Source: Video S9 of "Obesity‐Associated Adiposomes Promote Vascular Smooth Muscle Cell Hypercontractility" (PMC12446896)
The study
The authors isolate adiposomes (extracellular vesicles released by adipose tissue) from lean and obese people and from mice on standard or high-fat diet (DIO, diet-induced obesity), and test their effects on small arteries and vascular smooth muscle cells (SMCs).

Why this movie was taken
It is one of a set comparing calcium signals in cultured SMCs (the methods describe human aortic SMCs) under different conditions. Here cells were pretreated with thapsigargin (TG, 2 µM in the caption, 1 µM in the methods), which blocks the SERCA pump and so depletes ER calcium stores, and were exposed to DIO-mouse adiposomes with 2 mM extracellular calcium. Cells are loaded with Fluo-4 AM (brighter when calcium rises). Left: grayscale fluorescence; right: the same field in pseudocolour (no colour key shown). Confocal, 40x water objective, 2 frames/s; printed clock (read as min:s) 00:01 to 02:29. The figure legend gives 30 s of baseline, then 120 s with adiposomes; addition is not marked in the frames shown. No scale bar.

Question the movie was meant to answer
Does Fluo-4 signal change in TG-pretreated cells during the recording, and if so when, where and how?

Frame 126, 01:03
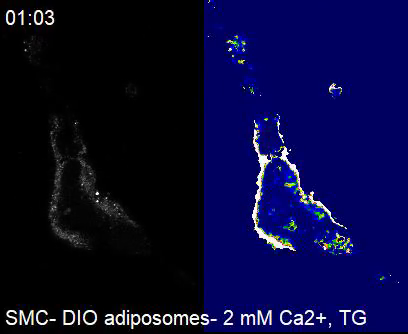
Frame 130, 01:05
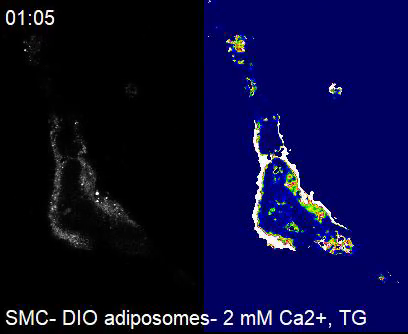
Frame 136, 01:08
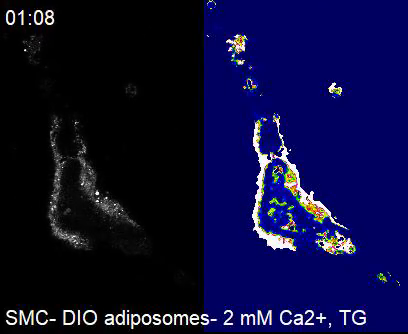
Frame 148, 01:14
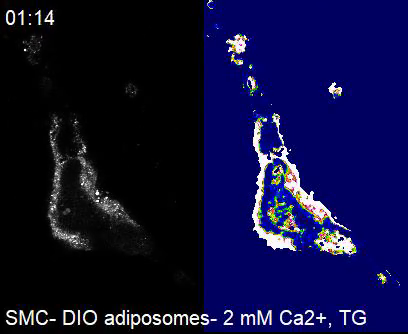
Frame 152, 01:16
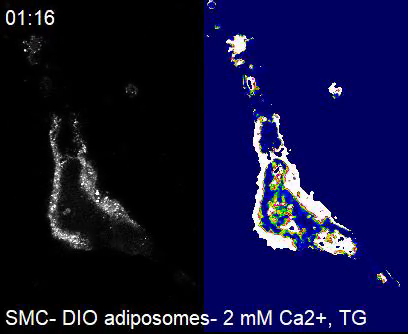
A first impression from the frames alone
A separate fragment follows the cell through the rise, pause, fall and late step. Seen: the isolated object brightens, pauses, restarts, fades and steps down with the cell, in similar proportion. Established: calcium diffusing inside the cell or voltage spreading along its membrane cannot reach an unconnected body. Inference: there are three options. The fragment is living cell material responding to the same bath signal; it is joined to the cell by a process outside the section; or detection or focus changed for the whole field. If it is living and unconnected, the pause and shutdown must come from outside the cell, for example from changing adiposome or calcium delivery, not from the cell's own channels. This object is therefore the best internal test of the whole response.

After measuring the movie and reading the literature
Detached fragment brightens in step with the cell
In one movie, a small glowing body with no visible link to a muscle cell brightens, pauses, doubles, fades and steps down with it by nearly the same factor, and the movie cannot tell whether the light reaching or leaving the whole field changed or both bodies took up calcium.

What cannot be decided comes first. S9 holds no calcium-insensitive object that could separate a change of light from a change of calcium, and the image of Fig. S5 could not be opened.

The observation is real but rests on one fragment and one cell. The ring-shaped body, with no visible link to the cell, shares all four of its transitions: a rise at frame 130, a second at 154, a fall at 179 and a step at 240, within about 0.6 s. The second rise is 2.36-fold in both. Both then return to about the pause level (0.99 and 1.01).

The frame 146-186 pulse looks multiplicative. In 6 of 6 regions the peak is within 10% of one fitted line, and the fragment's fold is ordinary among same-size discs in the cell. The spread is close to the no-change floor (0.16 against 0.137), while the S8 rise is less uniform (0.28). The first S9 rise is patchy (0.435) and follows visible focus or shape change.

Detector gain is excluded: relative noise falls from 0.193 to 0.124 and returns to 0.197, as more photons would give, and simulated light and gain changes separate in 6 of 6 settings. More photons can still come from calcium-bound dye or from more excitation or better collection. I infer a field-wide optical change as the likeliest single cause, at about 43%.

Several measurements go against it. The upper blob and lower right return to 0.915 and 1.10, and raw folds span 2.05-2.62. Specks are about 3.5 times as frequent in the pulse even after scaling for brightness. One residual statistic failed for unknown reasons. No such pulse occurs in the five other movies opened.

The rival, a bath signal to living bodies (about 35%), gains most from S5. There 2 of 2 isolated bodies rise about 3-fold with the cell while its thin parts rise about 1.4-fold, and their size and position do not change at onset. Against it, the two brightest detached bodies in S8 do not follow the cell. A tether outside the slice is not excluded.

The first reader's logic is partly supported: a common cause is needed unless a tether exists. That the cause is adiposome or calcium delivery is not shown.

The readable parts of the source paper do not treat detached bodies. Fig. 5B shows two, unmeasured; Fig. 4 adds nothing on them. The nearest opened work shows calcium entry in platelets; nucleus-free shed bodies can be alive. Beads or a reference dye would decide.

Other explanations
1) Shared bath signal to living, dye-loaded bodies: about 35%. For: in S5, 2 of 2 isolated bodies rise 2.7- and 3.1-fold with the cell body (2.6) while tail and process rise 1.4- to 1.5-fold, so one light change does not explain S5. Their position is stable to 0.3 px and radius changes under 3% at onset (2.31 to 2.29; 4.73 to 4.81 px), which argues against refocusing. Against: viability unknown; S8's brightest detached bodies do not follow; S9 fragment and cell agree in fold, return and late step more closely than S5 bodies do.

2) Tether outside the slice, or the fragment is a section of the same cell: about 12%. For: confocal slice and clipped background. Against: no bridge in the peak average. Not excluded; needs a z-stack.

3) Focus change during the pulse: about 6%. For: the tail fades and a process edge appears before the first rise. Against: during the pulse pattern correlation with peak is 0.93-0.98 (f151-171) and shifts are about 0.1 px.

4) Detector gain or display scaling: about 2%. Against: noise scales as for more photons, with simulated controls; text constant.

5) Other, such as scattered light: about 2%. Near background stays at 0.1-0.3 gray levels.

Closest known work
Nearest opened: PMC5454102 (passages). Fluo-3-loaded single platelets, which have no nucleus, admit external calcium under shear. Same: a cell piece responds to an outside stimulus. Differs: platelets, shear, no parent cell beside them. What is left as new: only the stepwise match of a detached body and a cell under adiposomes, whose cause is untested.
PMC11906356 and PMC12540046 (passages opened): blebbisomes, nucleus-free bodies up to 20 um with working mitochondria. Same: detached material can be alive. Differs: no calcium response in the passages returned.
PMC2763293 (passages opened): ratiometric signals are independent of illumination intensity, unlike single-wavelength dyes such as Fluo-4. Same: the weakness behind the leading reading.
PMC12446896 (source, passages opened): the cell response only.
PMC7817837, PMC11697022: not opened, abstracts only.

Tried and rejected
Repeated frames: none. Drift: under 0.5 px. Fragment saturation at peak: none. Detector gain: rejected in 6 of 6 simulated settings. Fragment lag as diffusion: most dim regions look late on the rise and slightly early on the fall, which fits clipping or compression better. Specks as a light reference: ambiguous and partly against the light reading. Bright puncta: saturate. Background: clipped. Global block-residual test: 1.10 against a null of 0.136, unexplained, not relied on. Focus as the cause of the S5 rise: body size and position do not change.

